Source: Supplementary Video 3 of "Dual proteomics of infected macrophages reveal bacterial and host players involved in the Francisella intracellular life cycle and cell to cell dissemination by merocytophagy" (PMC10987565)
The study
The authors infect mouse macrophages with the intracellular bacterium Francisella novicida, measure bacterial and host proteins, and follow infected cultures by live imaging.

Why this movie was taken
It is one of three example movies from time-lapse imaging of infected cultures. The cells are J774A.1 macrophages (mouse macrophage-like line) with a nuclear-restricted red fluorescent protein, mKate2 (red). They were infected for 1 h at 100 bacteria per cell with wild-type F. novicida constitutively expressing GFP from a plasmid (green), washed, then kept in medium with gentamicin, used to prevent infection from outside the cells. Single panel: green and red fluorescence over a grey transmitted-light image, Incucyte S3, 20x objective, one image every 2 min. The printed clock (h:min:s) runs from 17:58:00 to 29:14:00; its zero point is not stated. Scale bar 100 µm. The supplied legends describe only Videos 1 and 2, so details come from the main text and methods.

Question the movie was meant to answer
How do cells with and without green signal behave over time, and does the distribution of green signal among them change?

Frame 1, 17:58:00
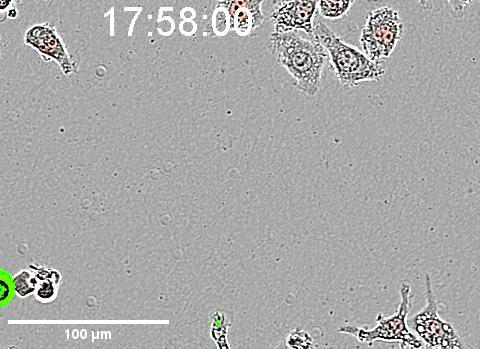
These J774A.1 macrophages crawl, extend processes and engulf particles, and *F. novicida* exploits that uptake. In other work, the bacterium escapes the phagosome and multiplies in the cytosol until the host dies, often by inflammasome-driven pyroptosis. Here bacterial GFP reports where the bacteria are, and roughly how many, while mKate2 marks host nuclei. Gentamicin should kill bacteria released into the medium, so a cell that gains GFP later would more likely have received bacteria through contact with an infected cell or by eating its remains, although outgrowth of a few undetected bacteria inside it must also be considered.

At the first frame the infection is very uneven. Most macrophages, including the spread group and the lone elongated cell opposite it, have mKate2-positive nuclei and no detectable GFP, so they are uninfected or carry too few bacteria to see. One host has rounded into a sphere of intense GFP, consistent with a heavy bacterial load. It lies against two compact, GFP-negative macrophages with faint mKate2 nuclei and a few small fragments; an overlapping movie of the same study (Video 1) shows this pair arising from one rounded cell in the preceding minutes, so they are probably new daughters. A narrow cell holds a small GFP focus at one end, which could be early replication or recently acquired material. Two GFP-negative cells with long processes contain many vacuole-like, bright inclusions, suggesting active uptake or stress. The sparse culture leaves wide gaps, so any cell-to-cell transfer would require migration.

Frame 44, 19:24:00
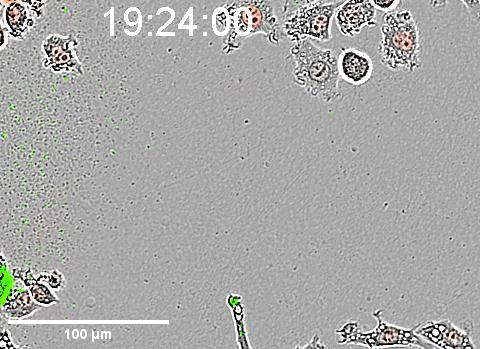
The heavily infected, GFP-filled host has burst and thrown its bacteria into the medium. It is still an intact sphere at the edge of view at 19:12; at 19:16 a dense GFP cloud pushes out around it, and by 19:18 bacterium-sized particles, many GFP-positive, reach roughly 60 µm from it. Explosive rupture of an overloaded cell fits pyroptosis, and an overlapping movie of the same study (Video 1) shows the same burst in full, though no marker here reports caspase-1 or gasdermin. By 19:24 the cloud is thinning, while a GFP-rich remnant stays behind, so much of the bacterial load remains in the corpse. Gentamicin should kill the freed bacteria, but GFP can outlast viability, so specks touching cells do not prove new infection. A few GFP specks that crossed the open ground by 18:56 came before this burst and need another source.

The two mKate2-positive macrophages beside the burst host survive it. Within minutes they spread and press against the remnant, perhaps beginning to clear it. The narrow GFP-positive structure lengthens and carries several foci, so its bacteria occupy a motile, living cell. In the GFP-negative group, one macrophage rounds up by 18:56 and stays rounded, probably entering mitosis, though early death is possible.

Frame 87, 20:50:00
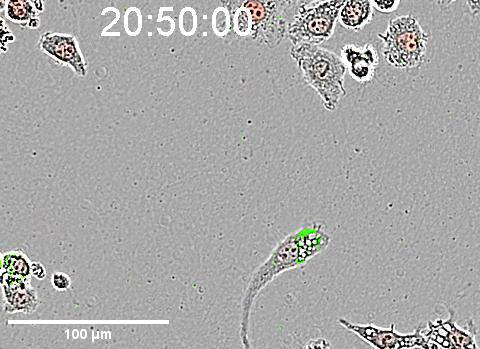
Macrophages beside the burst host are now handling its GFP-rich remains, so bacterial GFP is associated with cells that lacked it before. The pair closes on the remnant from 19:26, and GFP appears between and over them; by 20:50 foci surround the nucleus and dark vacuoles of at least one cell that still looks intact. An overlapping movie of the same study (Video 1, to 19:58) shows the corpse drawn in between this cell and a rounded neighbour out of view here. Engulfment of a dead host's remains therefore fits better than transfer between living cells, although bacteria stuck to the surface or an overlapping cell could look similar. The second member of the pair gains little GFP. The released cloud has largely dispersed by 19:38, and most distant macrophages remain GFP-negative, so loose bacteria have not yet caused widespread detectable infection.

The narrow infected cell crawls into the open ground, its vacuolated, GFP-rich front ahead of the nucleus and a long tail behind. A substantial bacterial load therefore has not stopped migration.

The rounded GFP-negative macrophage stays round until about 20:44, then becomes lobed by 20:50. That long delay weakens my mitosis reading; apoptotic blebbing is plausible, but late division remains possible.

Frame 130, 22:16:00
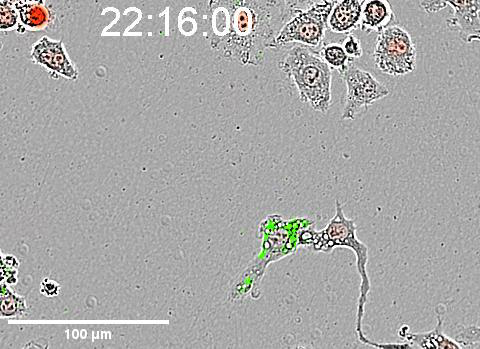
A GFP-negative macrophage has now made sustained contact with the heavily infected cell, which could allow bacterial transfer, though none is evident yet. The vacuolated neighbour sends a process across the open ground from 21:34 and meets the infected front by about 21:48. They still touch at 22:16, with GFP concentrated on the infected side and none clearly inside the neighbour. The infected macrophage meanwhile retracts its tail and becomes compact, and GFP foci now occupy most of its body, suggesting bacterial growth, redistribution, or both.

Another particle cloud, with a few GFP specks, fills the surrounding medium at 22:02 and largely clears by 22:16. The infected cell persists, so another host probably lysed out of view.

My apoptosis suggestion now looks weaker: the lobed macrophage separates into about three bodies by 21:18, and one spreads into an adherent cell. A delayed, abnormal, possibly multipolar division fits better, though the smallest body could be a fragment.

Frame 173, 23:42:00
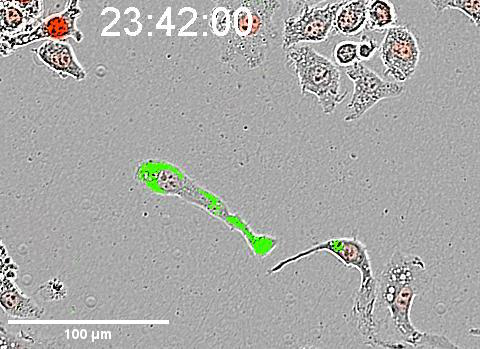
The vacuolated macrophage has bitten a bacteria-filled piece off its infected neighbour while both cells stayed alive. A first grip fails: at 22:28-22:36 its process holds the neck of a GFP-filled protrusion, but the donor draws the protrusion back by about 22:42 and the neighbour keeps no clear GFP. Contact continues, and from about 23:06 the neighbour's leading end reaches the donor's GFP-filled tail bulb, wrapping both sides of it by 23:12. By 23:22 the bulb lies within the neighbour's end, still tied to the donor by a thinning thread. The thread persists to about 23:32 and has parted by 23:36, and a compact GFP patch sits beside the recipient's nucleus as the donor crawls off with its nucleus intact.

This is the sequence expected of trogocytosis. In other J774A.1 cultures, *Francisella tularensis* passes between live macrophages on contact and both cells stay motile [PMC4786427]. Because the bulb is still attached when surrounded, uptake of an already shed fragment fits poorly, as does lysis, since no particle cloud appears. GFP cannot show whether the bacteria are viable.

The area of donor GFP roughly doubles from 22:16, probably reflecting continued growth. The distant macrophage group, without such contact, remains GFP-negative.

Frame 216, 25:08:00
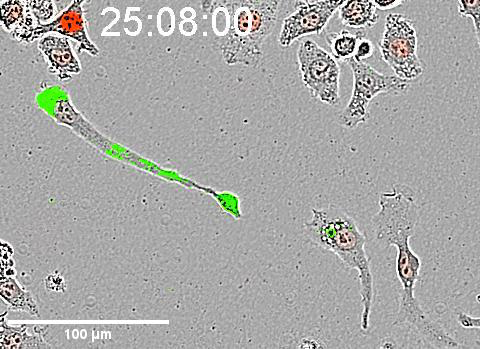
The recipient is holding on to the bacteria it acquired, and near the end of this interval the package starts to loosen. It retracts its long process by 24:10 and crawls with its GFP-containing end first, while most GFP stays as a compact patch among vacuoles beside the nucleus. Moving with the cell through these shape changes makes engulfed material likelier than surface debris. From about 24:50 small foci separate from the patch into the leading margin, without sustained growth of the total. In other work, *F. tularensis* taken from a live donor first enters a vacuole with two membranes, one of them the donor's, and must escape it to reach the cytosol [PMC6499538]; most bacteria here may still be at that stage, or dead. The next macrophage, which comes close to or touches this cell at 23:56 and 24:54, gains no visible GFP, so brief contact alone may not be enough.

The donor is still fully motile. Its nucleus advances roughly 75 µm in 86 min, but its rear lags, stretching the cell by about half. Bacteria crowd into the front and a tail bulb held by a thinning neck; *Francisella* is not known for actin-based motility, so cytoplasmic flow and squeezing probably move them. The bulb remains attached, but could become a shed fragment. The front now nears a GFP-negative macrophage, without clear transfer.

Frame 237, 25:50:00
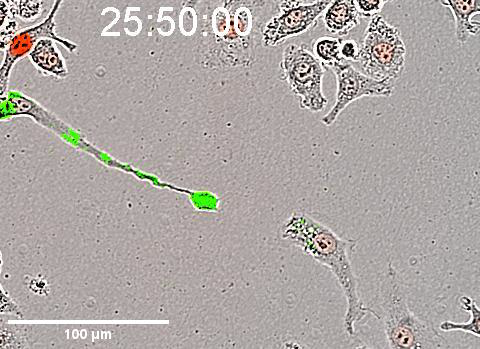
The recipient macrophage is now breaking up the package of bacteria it took in, and its bacterial signal is falling. The GFP patch is still largely compact at 25:14, separates into several foci among the vacuoles by 25:22, and by 25:50 lies as many small, faint foci through the cell's front. Total visible GFP drops by roughly two thirds or more over these 35 min, so this is loss as well as redistribution, although small scattered foci can fall below the display threshold. Digestion of the engulfed donor fragment, acid quenching of GFP, or both would dim it; escape of some bacteria into the cytosol could scatter the rest, but one vacuole splitting into smaller ones could look the same. This weakens my suggestion that the bacteria would stay confined in one vacuole.

Two GFP-negative macrophages probe the donor's front. One extends a process close to it around 25:30, then withdraws. The mKate2-bright cell reaches it by 25:42 and appears to be touching it at 25:50, with no visible transfer, though the contact is partly out of view. The donor keeps pulling forward, and its bacteria-packed tail bulb remains attached by a thin, beaded neck.

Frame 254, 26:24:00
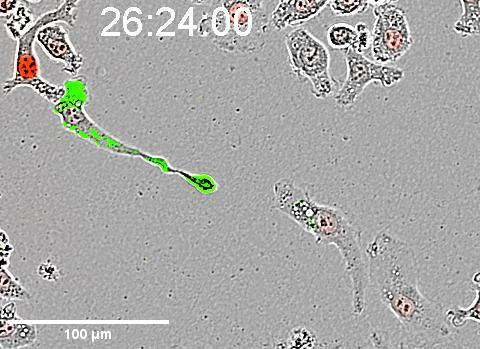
The donor macrophage has stopped pulling forward and is retracting toward its anchored tail. Its nucleus moves roughly 30 µm back toward the bulb relative to stationary debris, mostly by 26:02, and the stretched cell shortens. Actomyosin contraction or release of front adhesion would explain this, perhaps with repulsion on contact. The front stays active: a GFP-filled protrusion pushes sideways at 26:06, withdraws by 26:12, then extends toward a second GFP-negative macrophage by 26:18 and swells. The bacteria are probably carried passively with the cytoplasm.

The mKate2-bright macrophage follows and keeps a vacuolated process on the donor for about 30 min, yet shows no clear GFP, so even sustained contact does not guarantee transfer. The bulb remains attached.

In the first recipient, GFP foci become fewer and fainter beside enlarged, clear vacuoles. That weakens my cytosolic-escape suggestion and favours digestion, although acid quenching of GFP or simple dispersal could also dim the signal.

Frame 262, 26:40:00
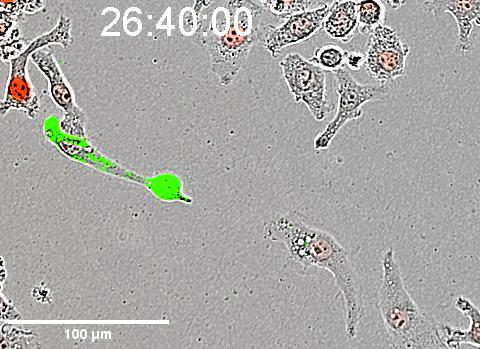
The donor macrophage is now reeling in its bacteria-filled tail. Between 26:26 and 26:30 the neck's GFP-filled bead and the end bulb merge into one larger, rounded swelling. By 26:40 this lies roughly 20 µm nearer the body relative to stationary debris, with only a thin spike trailing behind. Loss of adhesion at the tail, followed by recoil of tensed cortex and membrane, would explain the speed; bacterial growth could not fill the swelling so quickly. My suggestion that the bulb would be shed is weaker, though the narrow neck persists.

At the front, the mKate2-bright macrophage withdraws by 26:30 without visible GFP. The second GFP-negative macrophage arrives then and pushes a granular process against the donor, whose front flattens, curves around it and extends sideways by 26:40. This is close contact and could precede a bite, but no GFP is clearly inside the neighbour. The first recipient keeps only sparse, faint foci beside its vacuoles, with no sign of outgrowth.

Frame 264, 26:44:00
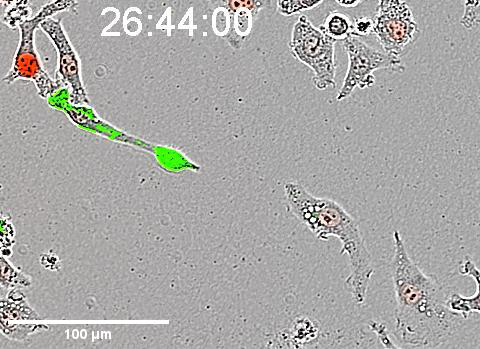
Two GFP-negative macrophages now engage the donor's bacteria-filled front at once, creating another opportunity for transfer, but no clean transfer is visible. The mKate2-bright macrophage reverses its withdrawal: by 26:42 its process has reached the front, and by 26:44 its nucleus has moved about 5 µm closer while that process broadens against the donor. The second neighbour stays pressed alongside. Between them the donor's sideways extension rounds up, then becomes lobed and ruffled. Its own contraction, pushing by the neighbours, or the start of biting could each explain this. GFP still looks continuous with the donor, although overlapping membranes would hide a small engulfed piece.

The donor's nucleus barely moves, so its recoil has paused. The tail swelling changes from round to spindle-shaped, tapering into a spike whose tip stays fixed relative to debris. I should therefore correct my tail-detachment reading: adhesion was lost only partly, and the tip remains anchored under tension.

The first recipient still shows no bacterial outgrowth.

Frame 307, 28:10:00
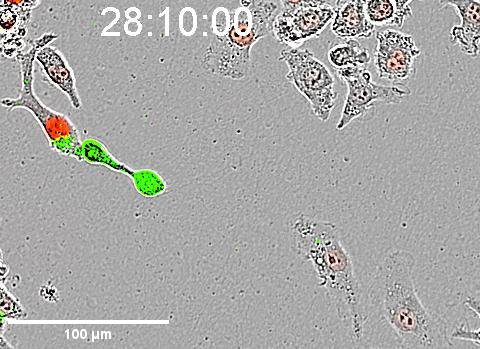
The mKate2-bright macrophage has now taken bacteria from the donor, the second apparent transfer between living cells in this movie. It advances about 25 µm toward the donor relative to debris, and from about 26:52 GFP reaches its nucleus through overlapping cell fronts. By 27:04 the GFP narrows between the two cells, and by 27:16 a separate patch lies on its side of a mostly GFP-free, ruffled junction. The patch then stays against its nucleus through 28:10. The donor keeps its outline and bacteria, and its nucleus is still visible at 27:56, so a bite of donor cytoplasm (trogocytosis) fits better than lysis. The few loose GFP specks at 27:56 appear after the patch.

GFP reached this cell within about 15 min of renewed contact, whereas its earlier contact of about 40 min was fruitless. Duration alone therefore does not decide transfer; broad overlap with a bacteria-filled, lobed front may matter more. The second neighbour withdraws by 27:12 without visible GFP.

The donor's tail tip, which I called anchored, lets go by 27:12; its bulb rounds and the cell shortens by about 40%, concentrating its bacteria. The first recipient's GFP has stopped fading: after a low near 26:50, a few foci beside its nucleus are slightly brighter by 28:10, so some bacteria may have survived.

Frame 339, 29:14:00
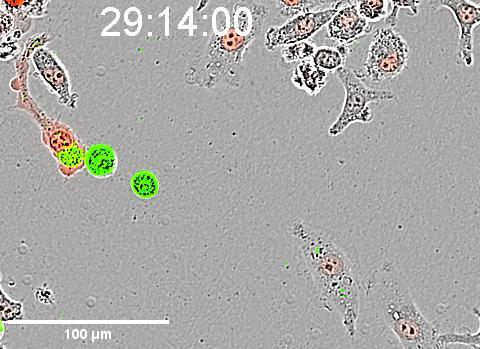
The donor macrophage comes apart into two bacteria-filled spheres, and the mKate2-bright recipient beside it dies or begins to die within minutes. The donor's neck breaks at 28:56; the bulb is already round, and the body draws in its torn end to become a sphere by about 29:10, each roughly 17-20 µm across. Collapse of cytoskeletal tension with swelling would explain this. The bulb is shed after all, reversing my later doubt. Neither sphere releases a particle cloud. Donor death is possible but unproven: in a companion movie (Video 1), an infected host stayed a GFP-filled sphere for hours before it burst.

The recipient's GFP patch becomes rounder and fuller while the donor stays pressed against it, through growth, further uptake, or both. At 29:06 its body shrinks, leaving fine fibres; between 29:08 and 29:10 mKate2 floods from the nucleus into the cytoplasm, and smooth blebs follow by 29:12. Mitosis would also release mKate2, but the elongated, blebbing shape favours death, possibly pyroptosis triggered by the acquired bacteria or the adjacent donor.

In the distant group, a GFP-negative macrophage contracts at 28:20 and blebs by 28:24, probably apoptosis, so detectable infection is not required for death. The first recipient survives, and its few foci have brightened about threefold since 27:10, suggesting slow regrowth or recovery of quenched GFP.

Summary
*F. novicida* multiplies inside macrophages and apparently uses their contact and engulfment behaviour to reach new hosts. At 17:58 most macrophages lack GFP, one host is a GFP-filled sphere, and a narrow cell holds a small focus. The sphere bursts at 19:16, throwing bacteria about 60 µm within minutes; neighbours then close on its GFP-rich corpse and gain GFP by 20:50. This cloud and another at 22:02, from an unseen source, disperse without widespread infection. The narrow cell keeps crawling as GFP comes to fill much of its body by 22:16, probably reflecting bacterial growth.

At 23:06-23:36 a neighbour surrounds this donor's GFP-filled tail bulb while it is still tethered, then severs it as the donor crawls away intact. The acquired patch scatters and dims by 25:50, is almost gone near 26:50, then partly recovers. The donor stretches, packs bacteria into a new tail bulb, then recoils. The mKate2-bright macrophage acquires GFP around 26:52-27:16, and its patch later becomes fuller. At 28:56 the donor's neck breaks, and by 29:10 it has become two GFP-filled spheres. At 29:08-29:14 mKate2 spreads into the second recipient's cytoplasm and it blebs.

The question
GFP distribution does change, by two routes: macrophages gain GFP from the remains of a burst host, and from a living infected cell they touch, while most distant cells stay negative. GFP-positive cells can remain motile for hours, but one host bursts, the donor finally rounds and breaks apart, and the second recipient shows signs of death. GFP-negative cells mostly survive, though one contracts at 28:20 and blebs by 28:24.

The movie answers this clearly for these few cells, but only partly for the population. The frames at 23:06-23:36 and 26:52-27:16 best support transfer between living cells. Trogocytosis is strongly favoured for the first, because the bulb is surrounded before it separates, and likely for the second, but membranes were not labelled. Overlap and unknown bacterial viability remain limits. The early GFP gain by 20:50 follows host lysis and is probably corpse uptake.

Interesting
First, the two recipients diverge: one loses nearly all visible GFP, then regains a few foci over about two hours and survives, while the other's patch fills before it blebs. Bacterial dose, viability, escape from the vacuole or continued uptake from the adjacent donor may decide this. In other work, transferred *F. tularensis* starts in a double-membrane vacuole it must escape [PMC6499538]. I am confident of the difference, not the cause; the late recovery could be regrowth or relief of acid quenching. Galectin and LAMP1 reporters, with a bacterial division reporter, would test it.

Second, many contacts transfer nothing: the mKate2-bright cell's first contact lasted longer than the one that gave it bacteria, and the first recipient's earlier grip on a donor protrusion failed. Transfer may need a particular geometry or donor state rather than time, though missed small transfers are possible. My confidence is moderate. Two membrane labels, confocal imaging and actin or PI3K inhibition would help.

Third, the donor and its bulb become spheres that still hold bacteria, and the adjacent recipient loses nuclear mKate2 confinement about 12 min after the neck breaks. The early GFP sphere stayed intact until it burst, so the donor's spheres may be a late stage before lysis. A linked death signal is possible; coincidence is too, so my confidence is low. Permeability dyes, caspase-1 and AIM2 reporters, and knockouts across many pairs would test this.

